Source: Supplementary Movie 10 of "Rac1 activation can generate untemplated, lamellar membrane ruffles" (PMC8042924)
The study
The authors combine lattice light-sheet microscopy, a fast and gentle way to image volumes, with light control of the small GTPase Rac1, to study actin-driven membrane protrusions (ruffles) on the upper (dorsal) surface of cultured human RPE1 cells.

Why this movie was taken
It follows protrusions through sequences of photoactivation on and off. Cells express PA-Rac1, a Rac1 that becomes active under 445 nm light. The single grey channel is most likely mCherry fused to PA-Rac1, which is membrane-localised; brighter means more signal. The printed LASER ON / LASER OFF label presumably refers to the 445 nm laser. The text cites this movie where cells also received 100 nM PMA, a chemical that induces ruffling, but the caption does not mention PMA, so its presence is unsure. One panel; whether it is a projection or a slice is not stated. The printed clock runs from 0 to 1773 s; scale bar 5 µm.

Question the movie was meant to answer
How do the shape and movement of membrane protrusions compare between periods with the photoactivation laser on and off?

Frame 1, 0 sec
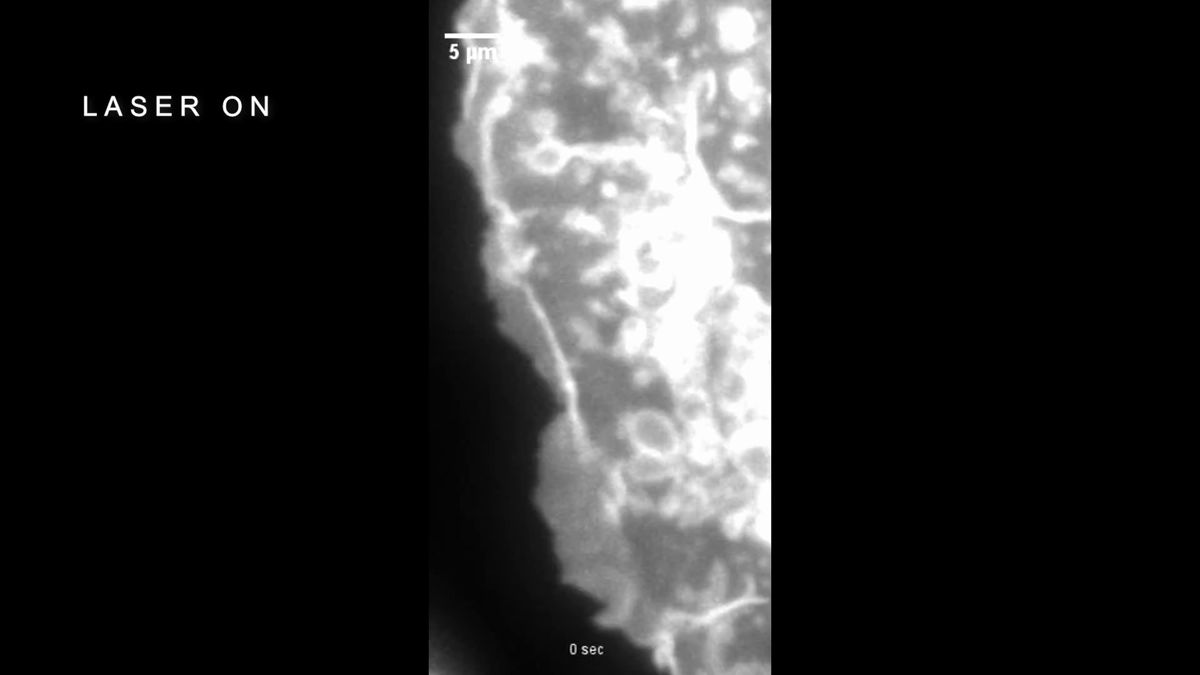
This is the margin of a human RPE1 cell, where the plasma membrane is pushed outward and upward by actin. Rac1 is the switch: in its GTP-bound form it recruits the WAVE complex, which turns on Arp2/3 to build branched actin that pushes on the membrane. In PA-Rac1, a plant LOV domain blocks the effector-binding site; 445 nm light releases it, and in darkness the domain refolds within roughly a minute or less, so Rac1 signalling should be reversible. The experiment tests whether protrusions need that continued input for their shape and movement. Endogenous Rac1 could also drive ruffling, and PMA probably does too: Supplementary Movie 8 of the same paper, captioned as having 100 nM PMA in the medium, appears to show this same cell.

At the start, with the laser labelled on, the cell already has an elaborate surface. Thin lamellipodia fan out along its free edge, the broadest several micrometres deep and fairly uniform in signal. Behind them, narrow bright ridges run along the margin and across the cell; these are probably ruffles standing upright, where folded membrane stacks the PA-Rac1 signal. Bright-rimmed rings a few micrometres wide look like macropinosomes or cups still closing, which ruffles are known to form. The brightest inner region probably combines thicker cytoplasm with internal membranes. One frame cannot show whether light produced these structures, or which are moving.

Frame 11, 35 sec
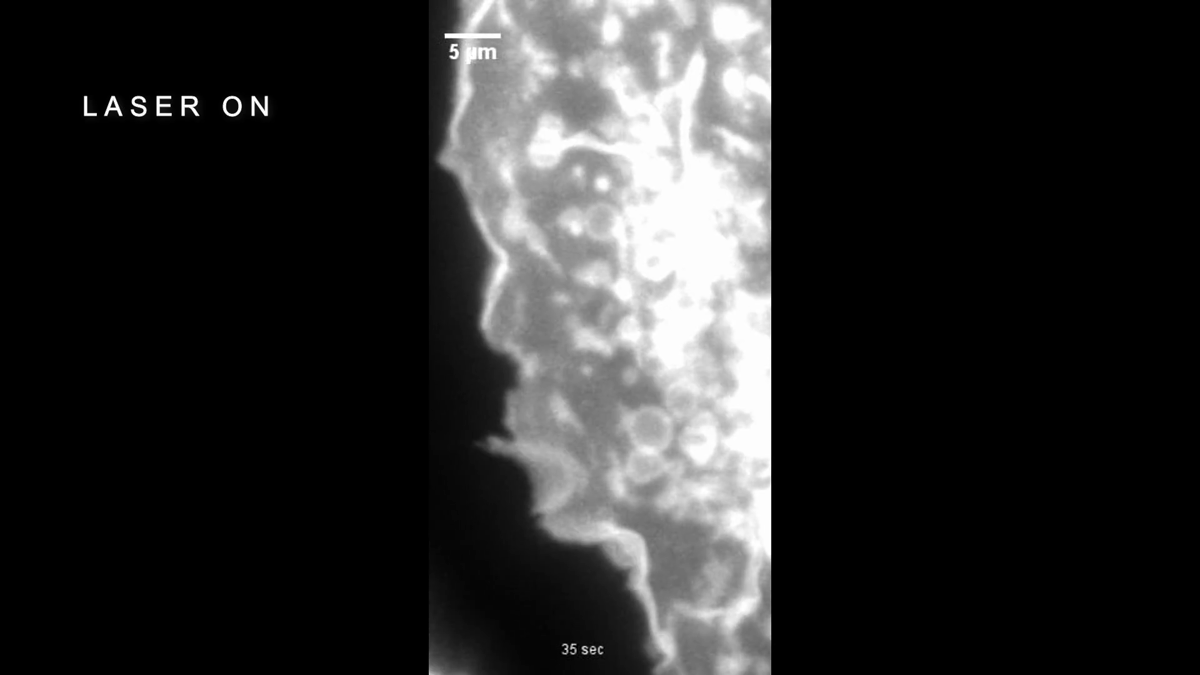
With the laser on throughout, the cell keeps remodelling its edge, protruding in some places while folding back in others. The upper part of the broad lamellipodium advances by about 2–3 µm in the first 18 s, while its lower flank draws in by up to about 5 µm. A bright ridge appears on that lower flank by 5 s and thickens as the flat sheet shrinks, so the sheet is probably lifting and curling back into a ruffle, through weak adhesion and actin retrograde flow. Simple disassembly would not so readily leave a bright fold. A narrow spike extends 1–2 µm from the sheet between about 17 and 29 s while the edge beside it withdraws; it may be an actin bundle or the corner of the fold.

Farther along, the margin advances by about 1 µm and its rim brightens, while the ridge behind the mid-margin shortens and is gone by about 23 s. Active Rac1 therefore seems to permit turnover rather than steady outward growth, though there is no dark period yet for comparison. The large ring rounds up and persists, favouring a sealed macropinosome over an open cup.

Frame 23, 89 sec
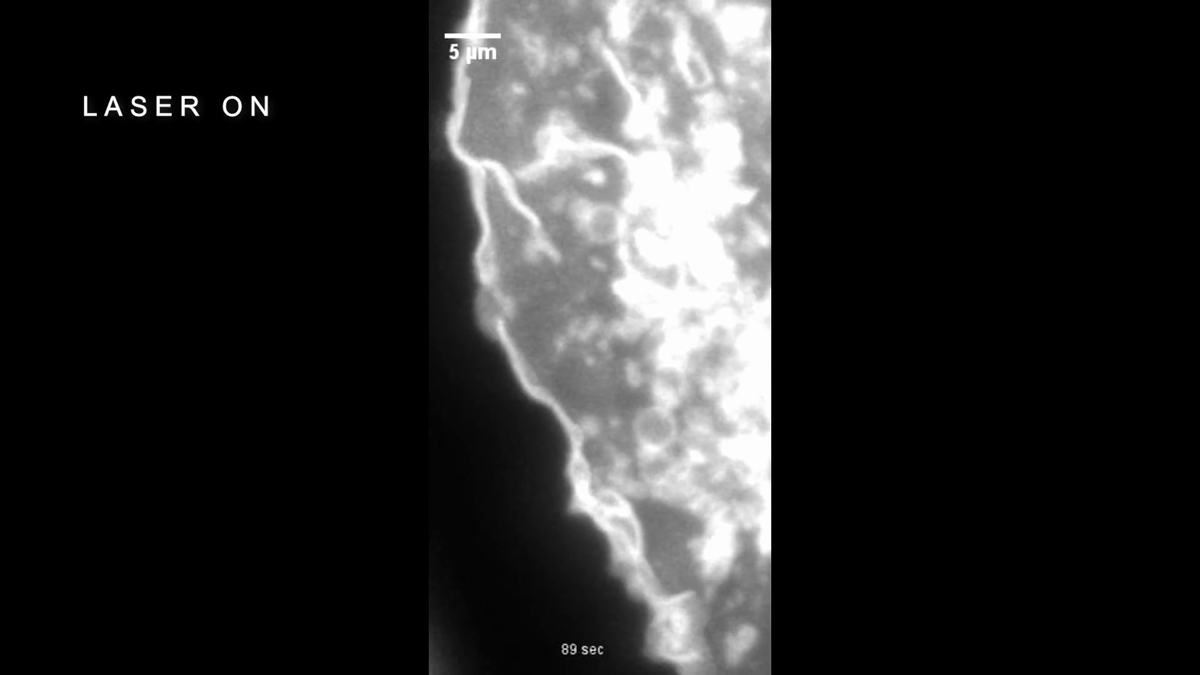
The cell keeps Rac1 activation on yet replaces its broad, lobed sheets with folded ruffles and a smoother edge. The large lobe withdraws about 4 µm by 47 s, losing its spike; a small tuft of membrane re-emerges there at 59–65 s and is gone by 71 s. Protrusion and retraction therefore cycle locally within tens of seconds, probably as branched actin assembles, flows back and disassembles. Meanwhile the notch farther up the margin fills by about 2 µm.

Along the lower flank, membrane ridges enclose a triangular pocket by 47 s, which narrows into elongated loops by 89 s. These could be folds collapsing together or an early macropinocytic cup, but no separate vesicle has formed from them. Another ridge sharpens behind the upper margin and meets it by about 83 s, making a fork.

The large ring still persists, although its neighbour fades by 59 s, perhaps through fusion or movement out of focus. Without a dark period, light dependence remains untested.

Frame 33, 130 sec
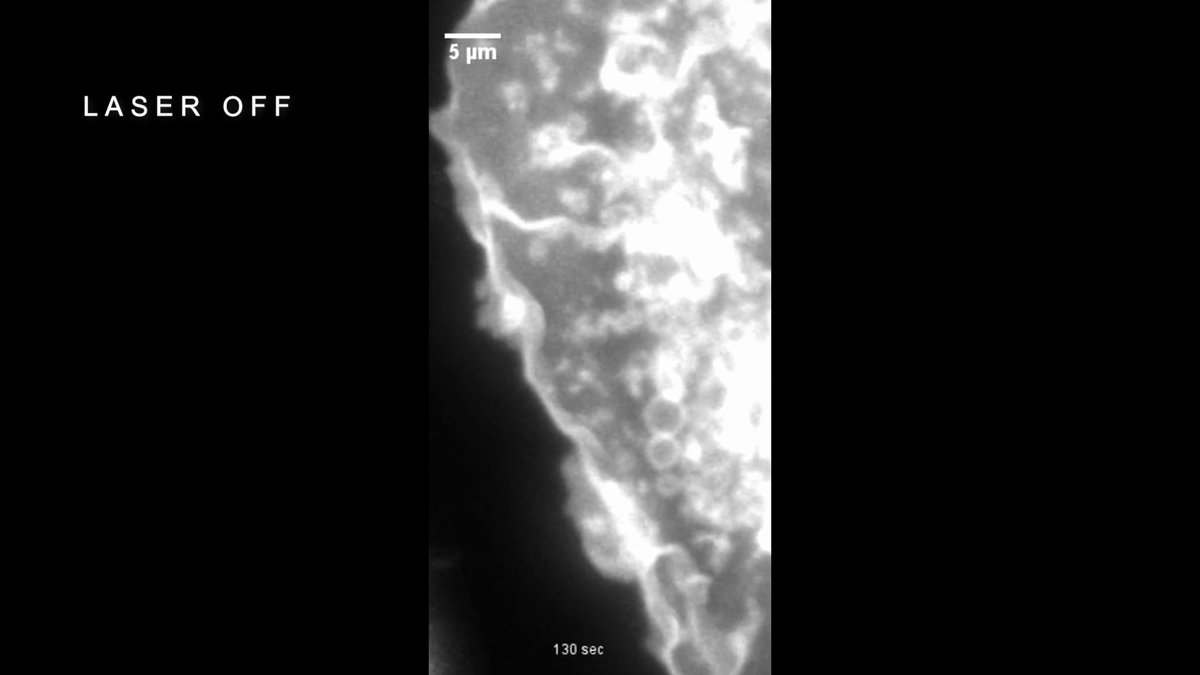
The cell enters its first dark period at 101 s, yet its membrane keeps protruding for the next 29 s. Along the lower flank, the looped pocket collapses into a thick ridge while a thin sheet spreads outside it, only a small fringe at 113 s but about 4 µm deep by 130 s, growing fastest after 119 s. A smaller ragged tuft forms around a bright fold at mid-margin. New branched actin must therefore still be assembling. Residual PA-Rac1 activity probably contributes, because the LOV domain and downstream WAVE–Arp2/3 need time to switch off; endogenous Rac1 could also sustain it.

The forked ridge zips along the margin by about 3.5 µm and extends inward to meet the bright interior. Toward the upper interior, another ridge curls into a nearly closed ring about 6 µm wide, probably a macropinocytic cup, though sealing is not shown. Two vesicle-like rings now sit side by side; the second was already visible at 101 s, so the dark did not trigger it.

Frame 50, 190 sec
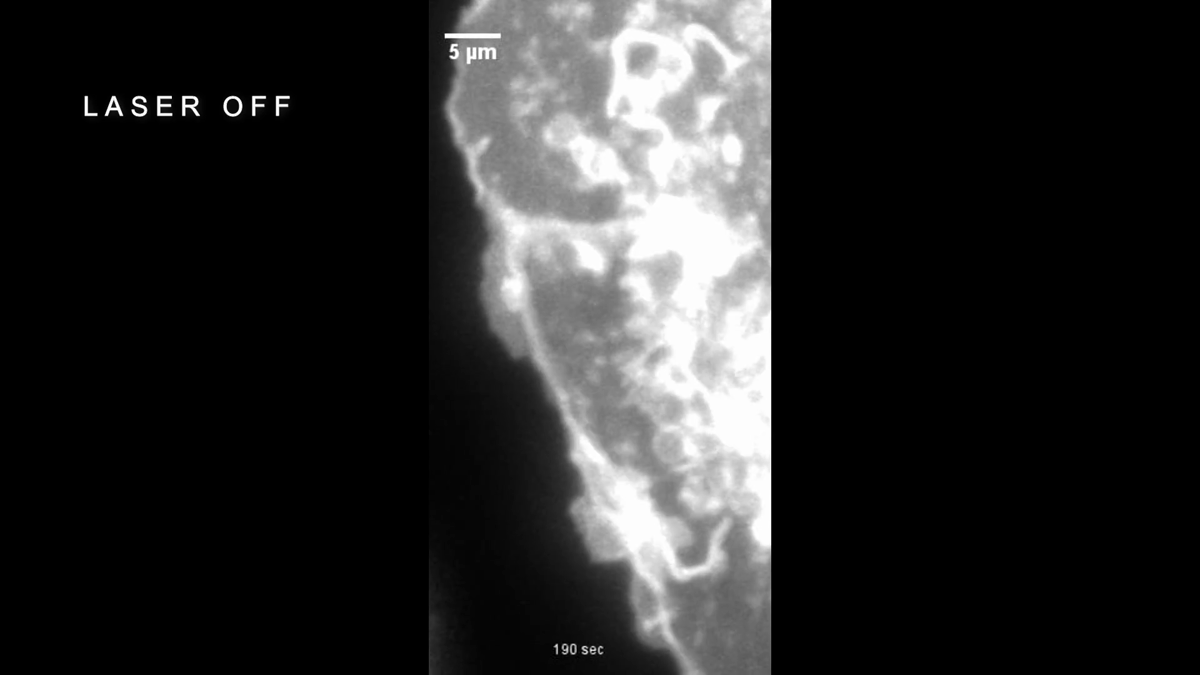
After 89 s in the dark, the cell still folds its membrane, and its edge sheets have collapsed selectively rather than all together. The upper margin spreads until about 154 s, then draws back roughly 2 µm by 166 s, leaving a sharp bright rim. Over the same seconds the lower-flank sheet becomes a triangle of thin ridges, which then crumples into a thick fold with a small tuft outside it. Both sheets probably lifted and folded as actin flowed rearward. Falling PA-Rac1 activity may have contributed, but similar collapses occurred in the light.

Meanwhile the mid-margin tuft spreads into a smooth fan by 190 s. PA-Rac1 should largely have refolded by now, so endogenous Rac1, perhaps helped by PMA, is the likelier driver.

The transverse ridge straightens, then broadens and dims, probably as it flattens. The curled upper-interior ridge opens into an arch by 166 s and re-forms a ring by 190 s, so the earlier possible cup had not sealed.

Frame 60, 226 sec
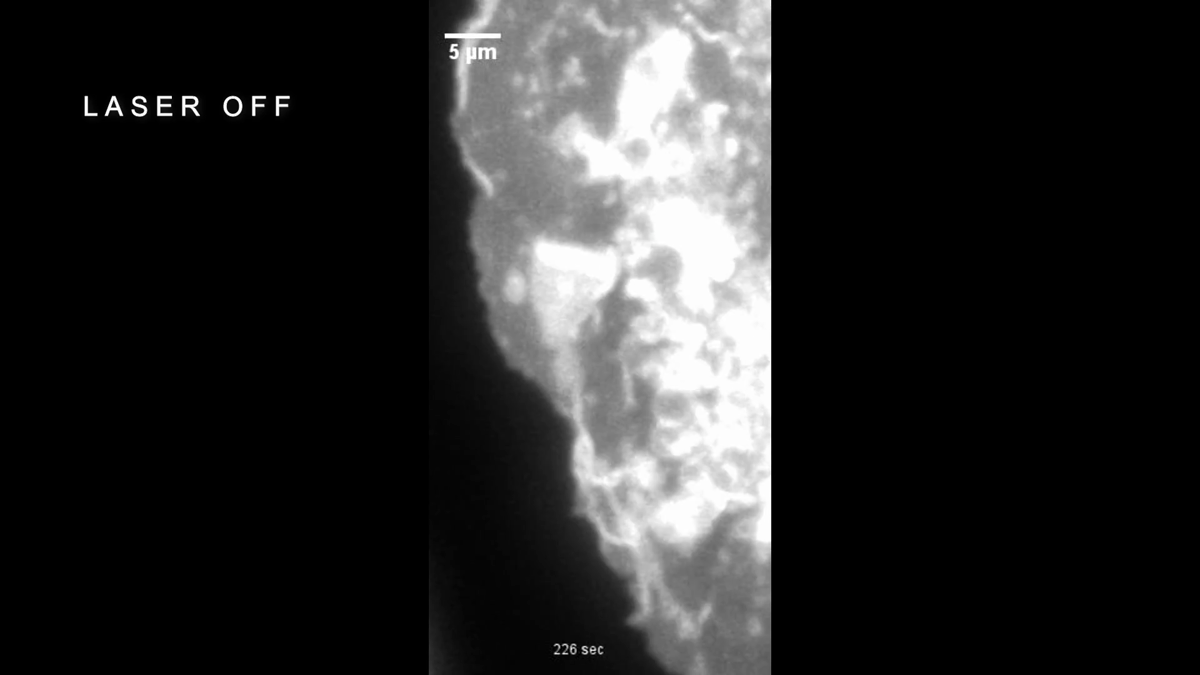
The cell builds a new lamellipodium and carries an older fold inward, even by 125 s in the dark. The mid-margin fan lengthens along the edge from about 11 to 20 µm, most obviously after 202 s, while advancing only about 1–1.5 µm. Branched actin assembly is therefore probably spreading sideways into neighbouring membrane. This strengthens the case for endogenous Rac1, though how much PA-Rac1 remains active is not measured.

Behind the new sheet, the old marginal ridge shifts inward by a few micrometres and broadens into a triangular veil. The transverse ridge detaches from the margin and is absorbed into the veil's bright inner part, so it folded rather than simply flattening as suggested earlier. Retrograde flow probably tilts this ruffle back over the dorsal surface.

The upper-interior ring fills in by about 214 s, and the hooked ridge near the lower flank condenses into a bright patch. Cup closure or collapse could explain both; neither leaves a clear new vesicle.

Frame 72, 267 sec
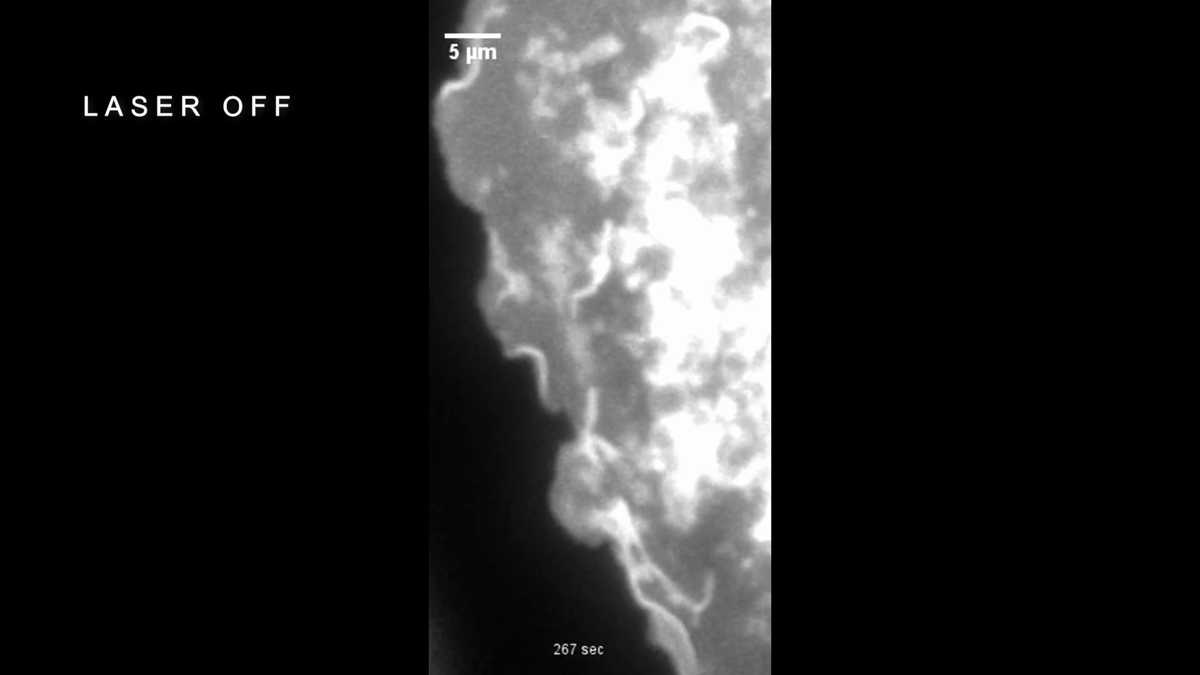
The cell is still cycling membrane out and back 166 s into the dark, with neighbouring stretches out of phase. The lower flank throws out a new lobe that advances steadily by about 2 µm between 243 and 267 s. Just beyond it, a sheet spreads about 3 µm by 243–249 s and folds into a bright rim by 261 s. Higher up, the margin's bright ridge fades as the edge spreads 1.5–2 µm. Such opposite behaviour suggests local control of Rac1 and actin, not a uniform decline after PA-Rac1 turns off.

The mid-margin fan now breaks up: folds appear from 243 s where its edge draws in by 1–2 µm, again consistent with lifting and rearward flow. One fold reaches the stationary bright spot behind it.

The older veil splits and dims, leaving a wavy ridge but no clear vesicle, so it probably flattened or disassembled rather than sealed. In the upper interior, a ridge curls into a loop, another possible cup.

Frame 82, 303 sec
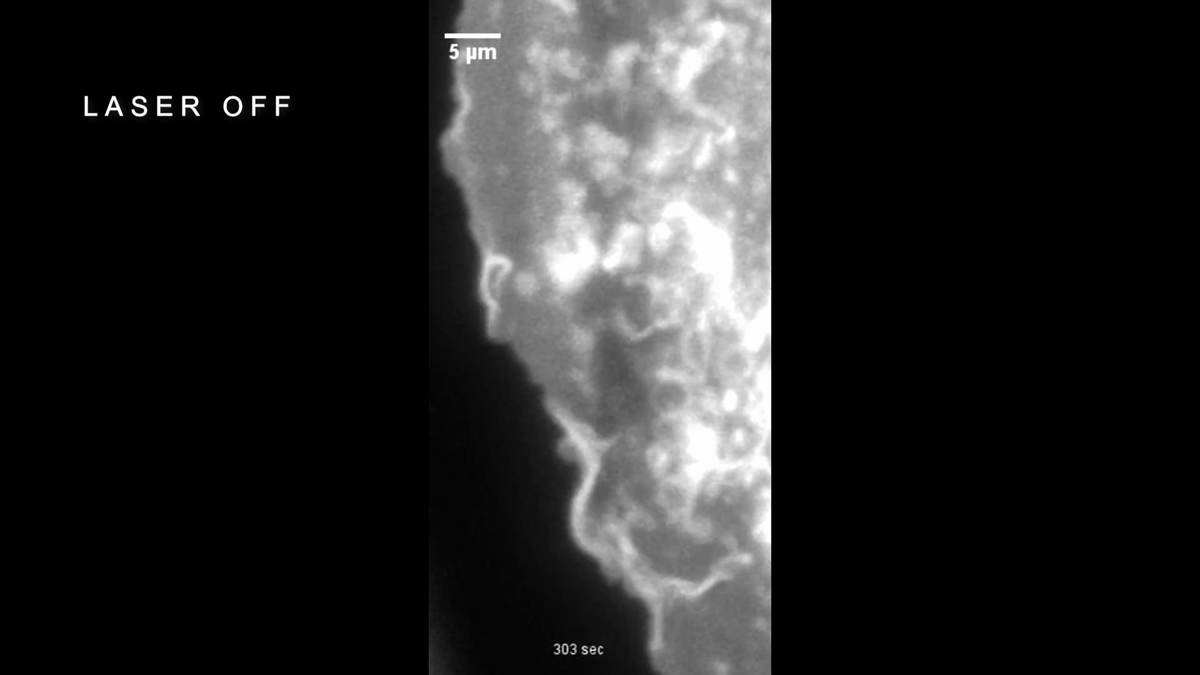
The cell now draws in several edge sheets and gathers them into tight folds, 202 s into the dark. The upper lobe rims itself with a bright ridge from 279 s as it withdraws about 1–2 µm. The lower-flank lobe narrows, then collapses into one thick curved rim by 303 s, about 2 µm inside its former edge. Retrograde flow is probably outpacing assembly in both, but earlier out-and-back cycles mean that this need not be a delayed Rac1 switch-off.

At mid-margin, a fold beside the stationary bright spot closes by 291 s into a loop about 2 by 5 µm, which persists. It is probably a macropinocytic cup or collapsed ruffle; sealing is not shown. The neighbouring wavy rim flattens by 279 s, while the lower-flank ridge extends inward by about 4 µm, so remodelling continues.

The interior dims abruptly by about a tenth between 297 and 303 s. This is probably incomplete imaging of that one volume rather than flattening of ruffles: the companion 3D movie, which appears to show this cell, loses patches of signal in a single volume at about the same time.

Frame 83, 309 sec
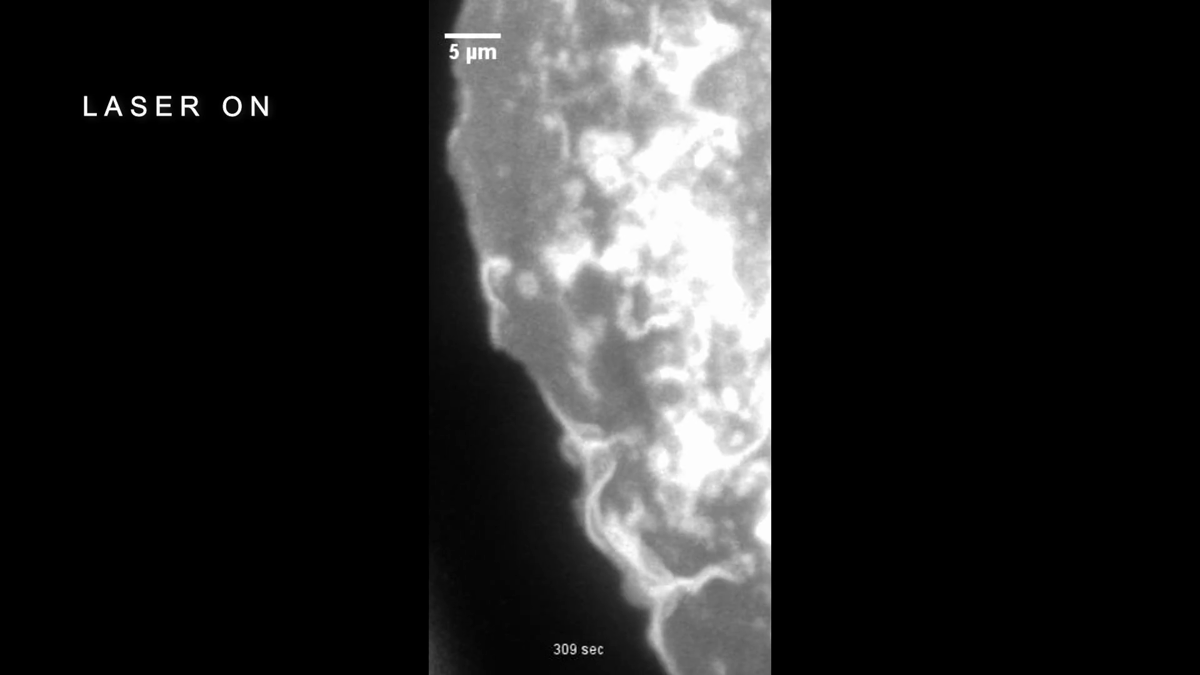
The cell's PA-Rac1 is being photoactivated again after about 200 s of darkness, but the edge shows no coordinated outward surge yet. LOV domains uncage Rac1 almost at once, whereas building branched actin into a visible sheet usually takes longer, so an early lag would be expected.

The margin mostly continues what it was doing in the dark. The lower-flank rim moves inward by another micrometre or so and separates into two strands, with a faint, narrow fringe outside its lower end that could be new lamellipodium. The upper lobe draws in slightly as its ridge fades. At mid-margin, the loop loses its inner arm and becomes an open hook, so it was probably an unsealed fold rather than a closed macropinosome.

The interior signal returns within 6 s to the level it had before the brief dimming, while the flat edge sheets barely change. This is recovery from an incompletely imaged volume, not a burst of dorsal ruffling after Rac1 activation.

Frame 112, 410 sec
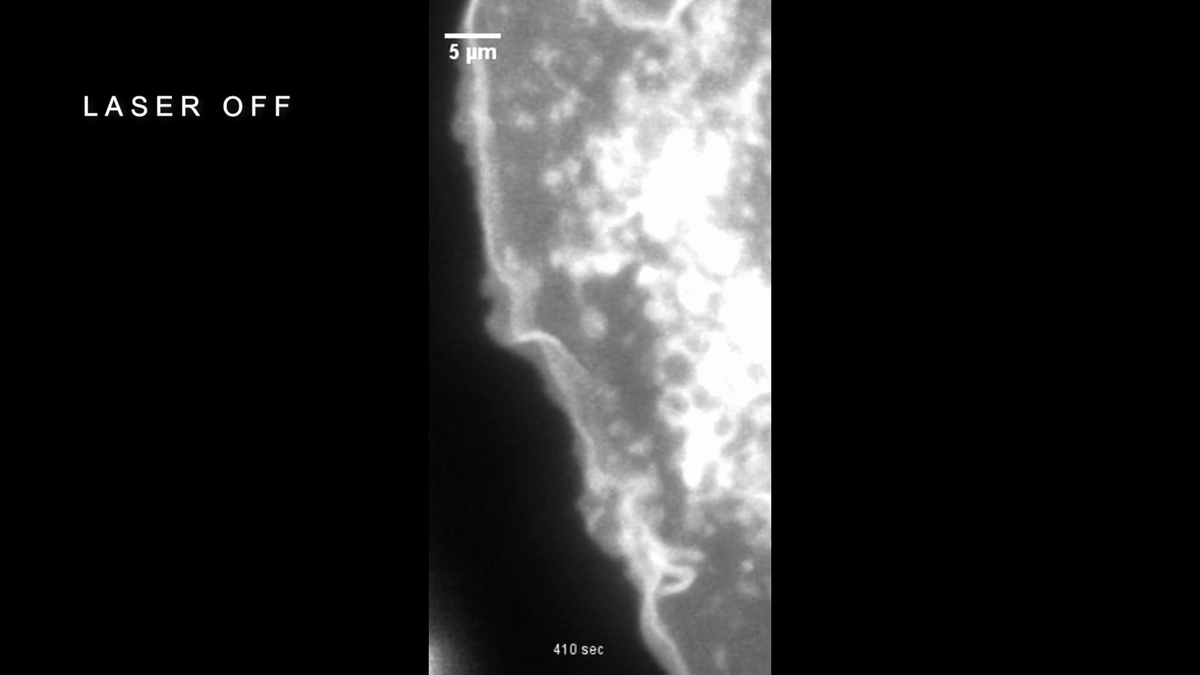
More than a minute of renewed photoactivation makes the cell fold its edge into longer, smoother ridges rather than push it far outward, so lag alone does not explain the missing surge. The lower-flank fringe seen at 309 s was real lamellipodium: it widens to nearly 2 µm by 327 s, then shrinks to a small lobe. By 345–374 s a thin ridge lines about 70% of the visible margin, up from about a third at 327 s. Active Rac1 may favour such continuous ruffles, but one light period cannot establish this.

The inward lower ridge bends into an arc by 345–357 s, narrows into a loop by 374 s and crumples into short folds in the dark, so it most likely collapsed rather than sealed. In the upper interior, a cup-like ridge appears by 345 s and stays open.

The mid-margin ridge starts to broaden inward into a veil by 369–380 s, while the light is still on, and keeps widening after darkness returns at 386 s, so light-off did not start it; retrograde flow probably carries it back. Ragged fringes emerge outside the ridges by 410 s, when residual PA-Rac1 activity could still contribute. Several round, dark-centred macropinosome-like vesicles persist inside; their origin is unclear.

